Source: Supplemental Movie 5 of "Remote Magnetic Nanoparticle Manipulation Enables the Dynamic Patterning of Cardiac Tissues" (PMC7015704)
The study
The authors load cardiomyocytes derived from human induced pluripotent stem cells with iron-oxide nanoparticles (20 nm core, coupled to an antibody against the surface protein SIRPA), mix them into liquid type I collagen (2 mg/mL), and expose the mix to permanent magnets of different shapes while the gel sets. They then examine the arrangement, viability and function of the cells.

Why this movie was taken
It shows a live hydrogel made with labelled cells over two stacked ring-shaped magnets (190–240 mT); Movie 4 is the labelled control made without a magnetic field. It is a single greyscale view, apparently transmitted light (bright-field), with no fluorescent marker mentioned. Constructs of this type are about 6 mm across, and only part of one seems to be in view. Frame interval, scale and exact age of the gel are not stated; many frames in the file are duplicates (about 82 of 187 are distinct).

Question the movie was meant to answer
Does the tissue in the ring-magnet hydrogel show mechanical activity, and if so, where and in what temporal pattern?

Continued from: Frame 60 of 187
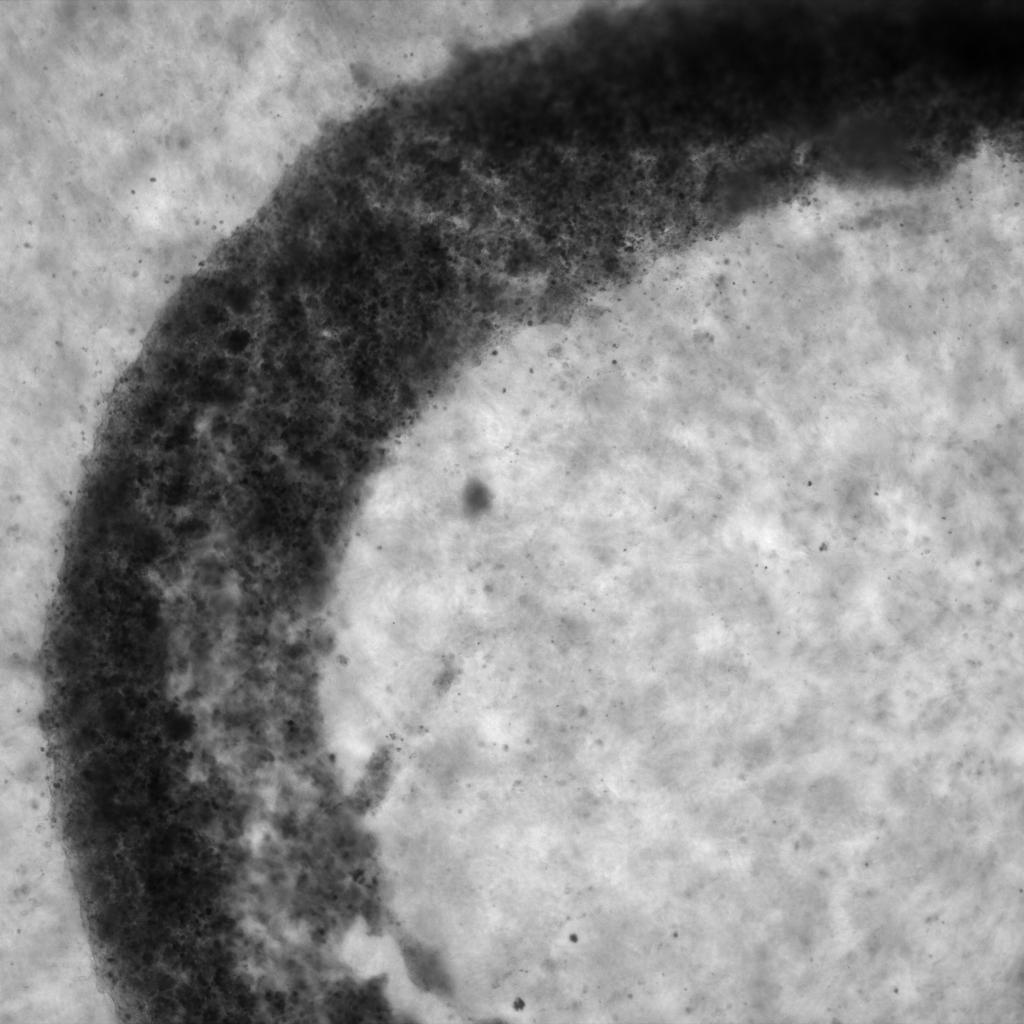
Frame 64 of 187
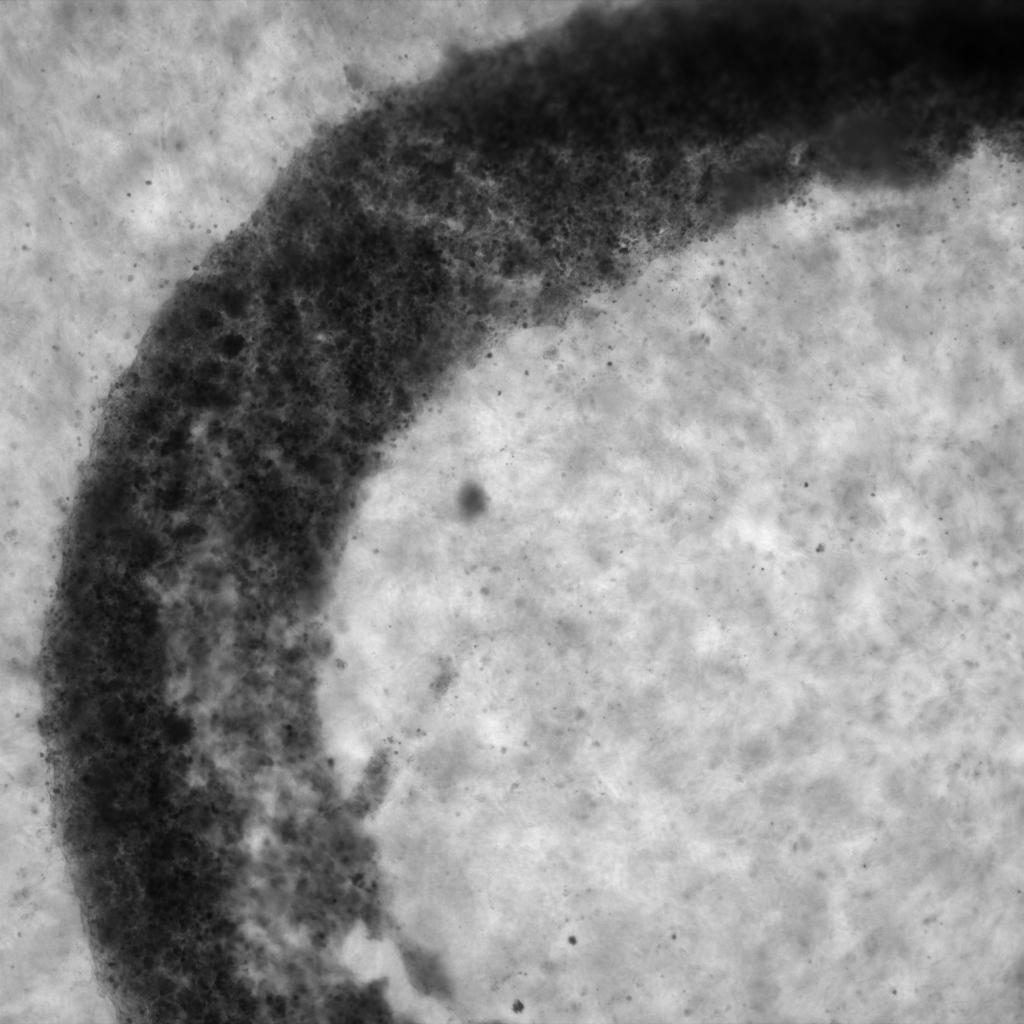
The cardiomyocyte band completes its sixth contraction and starts to relax. The shoulder moves to its innermost position and peak shortening in the first two frames, sliding fast down the arc, and then lengthens back to its middle length. The upper arc has been lengthening throughout and is stretched by the end, whereas the lower arm shortens first and is still partly shortened.

The two ends of the visible arc are thus in opposite phases for a moment: upstream cells probably have low calcium and are being stretched, while downstream cells still bear tension. This out-of-step state carries the shoulder and its rounded clumps as far down the arc as they have gone so far.

Deep lumen specks and outer collagen follow with smaller amplitude. The sequence of upper arc, shoulder, lower arm has held through every beat, which supports a stable direction of activation but does not identify the pacemaker or prove electrical coupling.

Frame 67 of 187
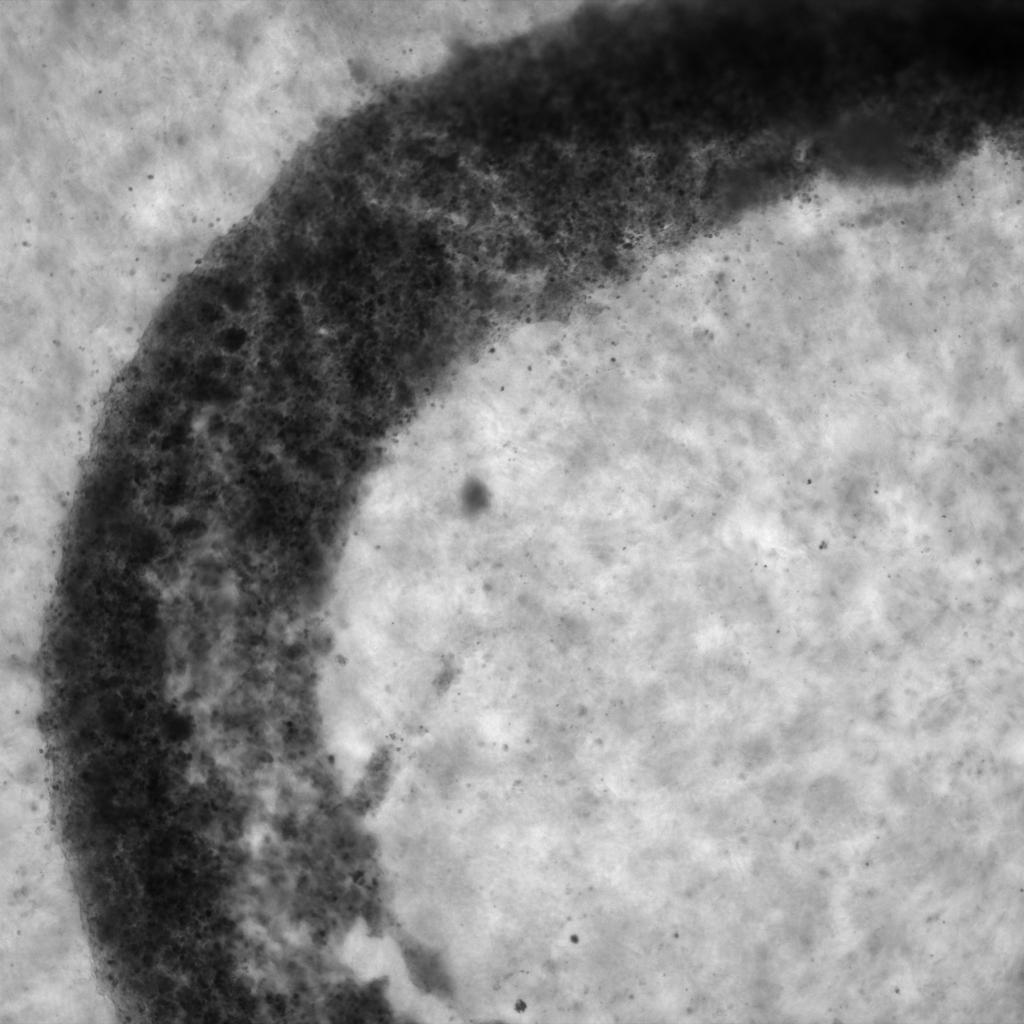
The cardiomyocyte band is lengthening again and is being drawn up the arc at the start of its seventh beat. The shoulder and lower arm stretch out and the shoulder moves outward, completing relaxation from the sixth contraction; the upper arc reaches its greatest length and then just begins to shorten. The shoulder and its clumps slide up toward the densest segment, with outer specks and lumen body alongside.

The visible tissue is mostly passive at this moment. Since it is lengthening while it moves up the arc, the pull probably comes from cells near or beyond the upper end of the view, already activated by the next impulse. Elastic recoil of tissue and collagen from the previous downward slide would act in the same direction.

The lower arm moves more than half as far as the shoulder. The deep lumen also shifts, but less, so the whole field does not move uniformly.

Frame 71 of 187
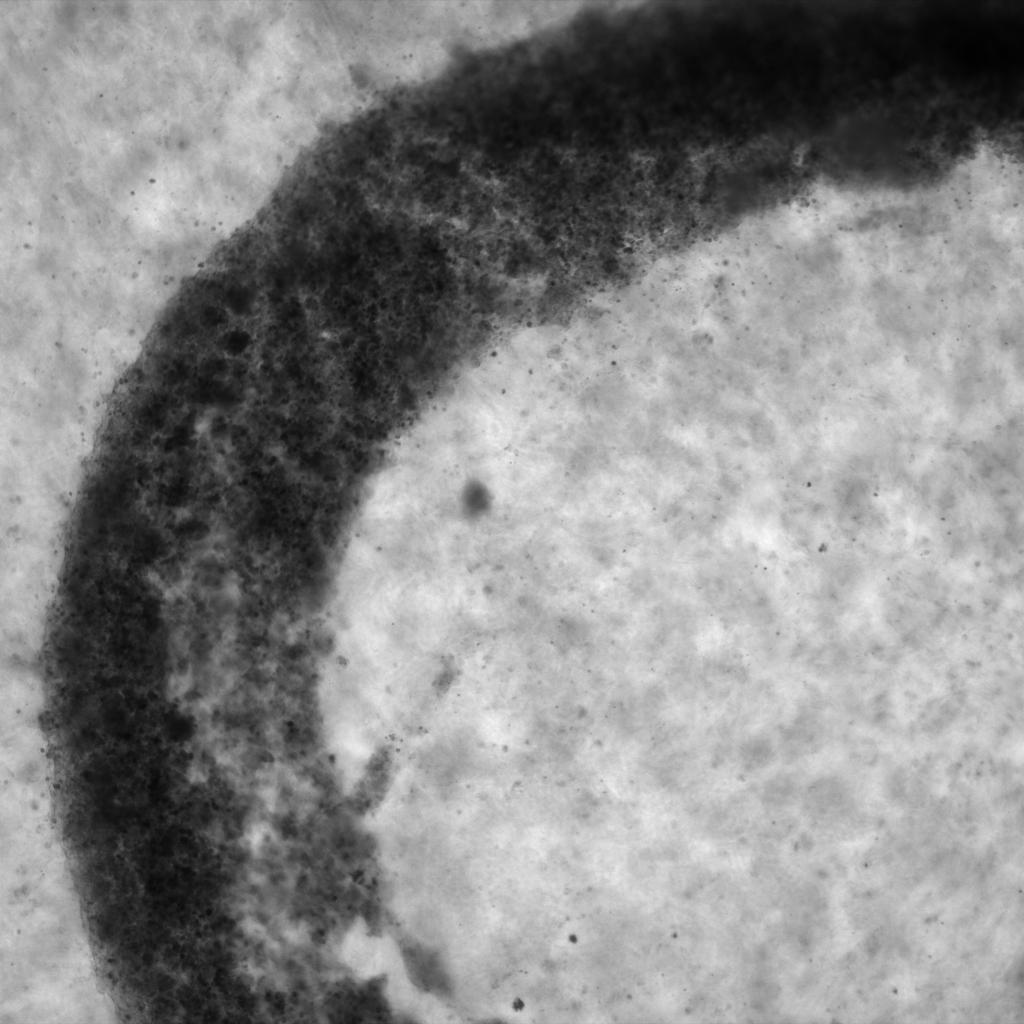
The cardiomyocyte band contracts in its seventh beat, and the visible ring tightens. The shoulder ends its sweep up the arc, turns, and is drawn toward the lumen as it changes from its most stretched to nearly its most shortened state. The upper arc reaches peak shortening, and the lower arm, still stretched early in the interval, shortens by the end while edging inward.

Inward movement together with shortening along the arc is what active sarcomeres in a curved band should produce; passive release would lengthen it. Outer specks follow, the lumen body moves with the shoulder, and the deep lumen shifts much less. The convergence argues against stage drift.

The beat matches its predecessors in size, order and interval. Regularity over seven beats favours one dominant source of activation, either a pacemaker or an impulse that returns along the ring, but calcium or voltage imaging would be needed to see it.

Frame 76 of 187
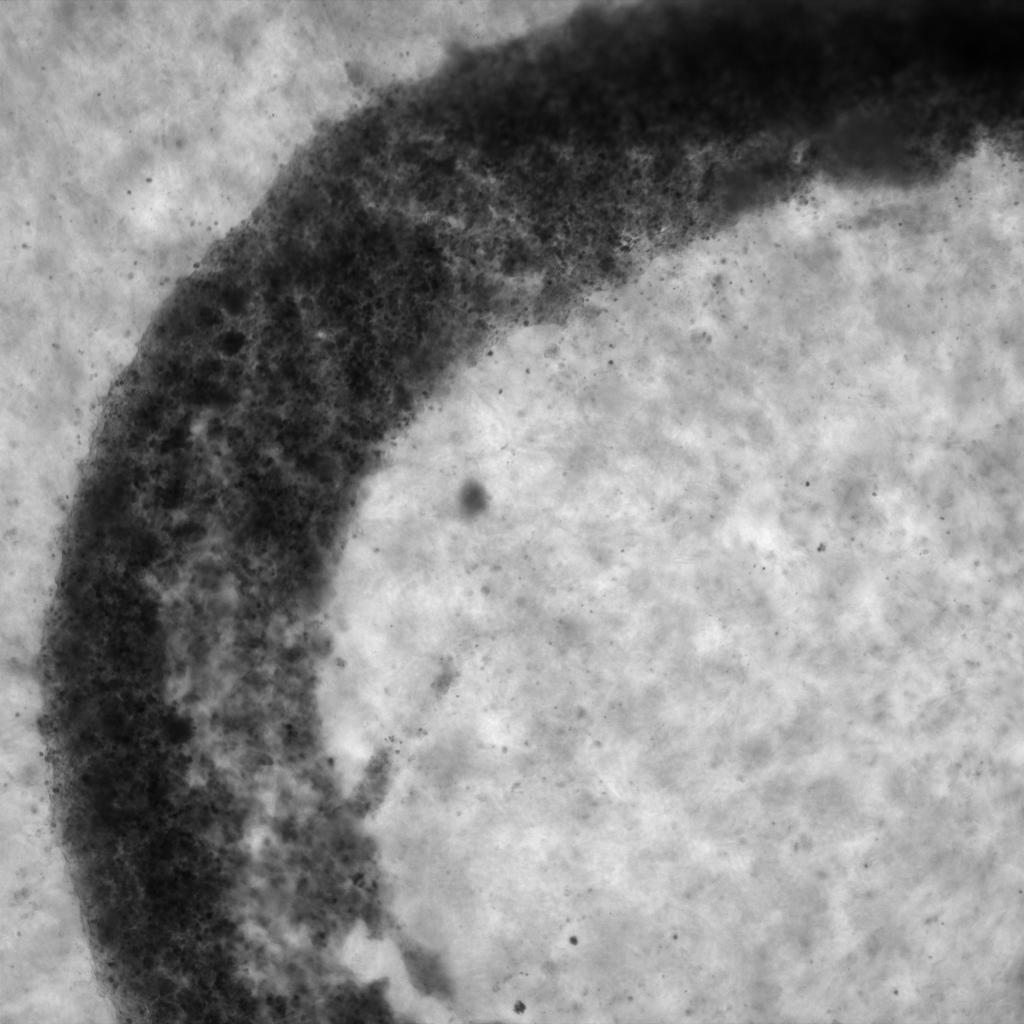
The cardiomyocyte ring passes the peak of its seventh contraction and relaxes. The shoulder is still slightly shortening at first as it slides a long way down the arc; it then lengthens, turns outward and begins to climb. The upper arc has let go first and is fully lengthened by the end, while the lower arm reaches its peak shortening early and lengthens later.

Calcium removal and cross-bridge release moving down the arc, with recoil of tissue and collagen, would account for this staggered return. The far upper edge also travels down and then outward, so it takes full part in the cycle.

The ring returns to the same shape and position after each beat. Over these few beats, the cells do not visibly pull the collagen into a tighter ring, so the deformation is essentially elastic. Slow compaction by the cells over hours or days would not be detected here.

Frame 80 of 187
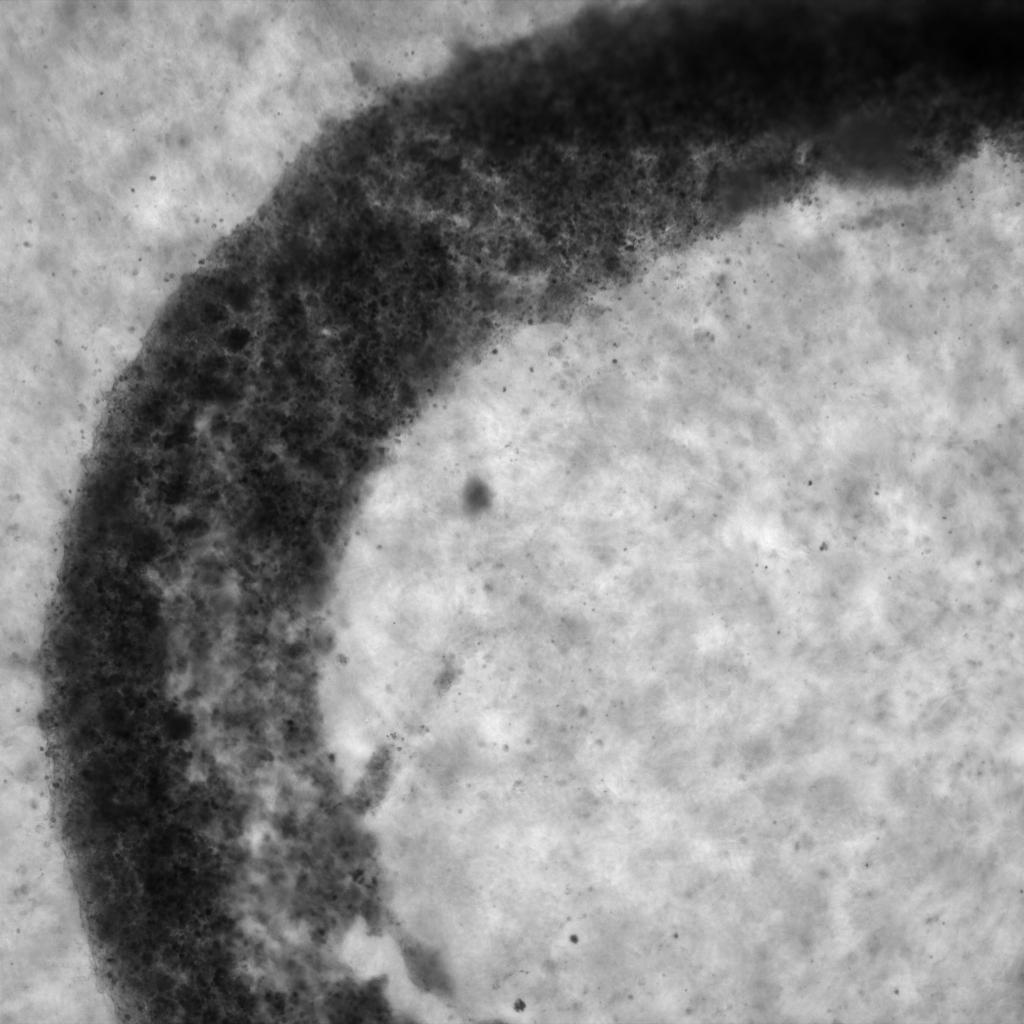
The cardiomyocyte band enters its eighth beat, with a pull up the arc as large as those before. The shoulder first lengthens slightly and moves outward, then sweeps toward the densest segment and begins to shorten and turn inward. The upper arc is already clearly shortened by then, whereas the lower arm has just passed its greatest stretch.

The interval since the previous up-arc pull is again about ten to eleven frames. The near-constant beat size and path suggest that calcium release and refilling of the sarcoplasmic reticulum keep up with the rate, since failure to do so often produces alternating strong and weak beats; calcium itself is not measured.

Most parts of the view move roughly the same way during this stroke, but their distances are graded and the band changes length along the arc. That fits early cells pulling later ones and the attached collagen, with little room for drift.

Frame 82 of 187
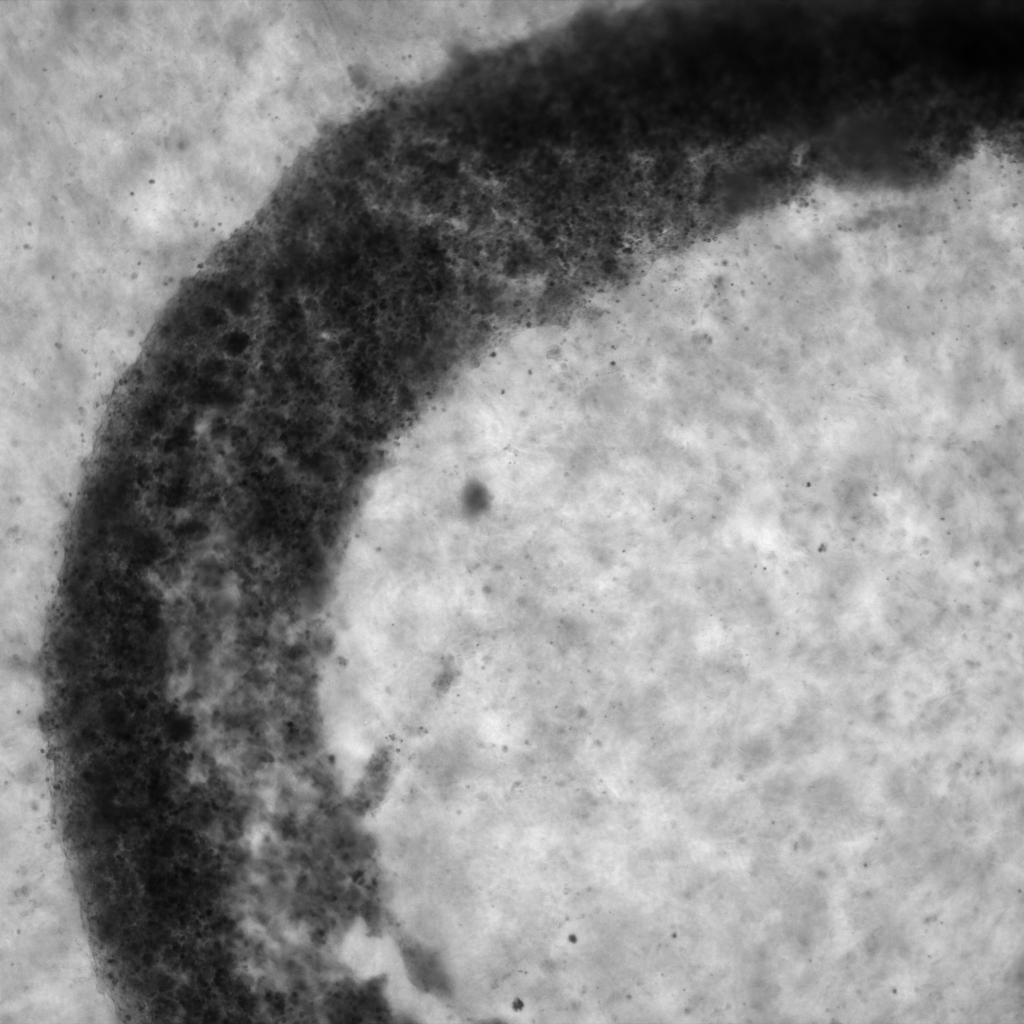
The cardiomyocyte band contracts along the shoulder in the main phase of its eighth beat. The shoulder slides down the arc but moves inward and shortens almost to its maximum; the upper arc is at its peak, and the lower arm turns from stretched to strongly shortened. The direction of sliding alone would suggest release, yet the tissue is becoming shorter, so active sarcomere shortening is the better reading.

The order along the arc is the same as in every earlier beat. Outer collagen follows the shoulder, and lumen body and deep lumen shift by decreasing amounts.

The visible tissue has thus beaten eight times with one repeating pattern: a pull up the arc, tightening that spreads from the upper arc to the lower arm, and then opening. This makes conduction along the band likely. It still does not show where the impulse begins, or whether it goes round the closed ring.

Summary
Human iPSC-derived cardiomyocytes form a dense curved band in cell-poor collagen, probably drawn there by the magnets' field gradient before the gel set; in the labelled control without a field (Movie 4) cells are spread through the gel. The band beats regularly with one repeating cycle. It is pulled up the arc toward the densest upper segment (peaks near frames 5, 16, 27, 37, 48, 59, 69 and 79), then shortens and is drawn inward while sliding back (shoulder most shortened near frames 8, 19, 29, 40, 51, 62, 72 and 82), then lengthens and opens outward. The same rhythm continues to the end of the file: 17 contractions in 187 frames, one every 10.6 frames, with little variation in interval or size. The likely engine is calcium-triggered sarcomere shortening, then calcium removal and elastic recoil, though the movie shows only motion. Tissue and gel return to the same position, with no visible lasting compaction.

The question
Yes, the tissue is mechanically active. All visible parts of the band take part: shoulder and upper arc move most, the lower arm a little over half as far, and the deep lumen least. Local shortening along the arc is about 1% from most stretched to most contracted. It does not occur everywhere at once. In every beat the upper arc shortens first, the shoulder about one frame later and the lower arm about another frame later, a delay of some 16% of the cycle along this third of the ring. The beats do not alternate between strong and weak, and consecutive frames all differ, so duplicates do not distort the rhythm. Beats per minute remain unknown because frame timing is not stated. Motion cannot prove electrical coupling, locate the pacemaker or show the unseen part of the ring.

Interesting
First, contraction sweeps from the upper arc to the lower arm. Upstream cells appear to pull on neighbours not yet contracting, which explains the up-arc stroke and the looped path of each clump. I am confident in the order of shortening, less so that an electrical wave causes it. The control also shows a sweep of compression across its more evenly filled gel, so the wave is not special to the ring shape; the ring would give it a defined path. Voltage or calcium imaging with pacing would test this.

Second, the band shows no clear rest between beats. In other iPSC-cardiomyocyte rings impulses can circulate with no long rest between rounds, while rings without circulating waves beat slowly (PMC7070090). A circulating impulse is possible here, but a fast pacemaker with slow relaxation would look similar, and the control also moves without a pause. Imaging the whole ring, or cutting it once, should decide.

Third, the lumen collagen follows the band without measurable delay, and the shoulder shortens somewhat faster than it lengthens (about 4.8 against 5.8 frames). The gel therefore seems mainly elastic on this time scale, and the asymmetry fits fast calcium release and slower removal. Confidence is moderate. Force measurement, rheology and calcium imaging, with blebbistatin to separate calcium from motion, would test it.

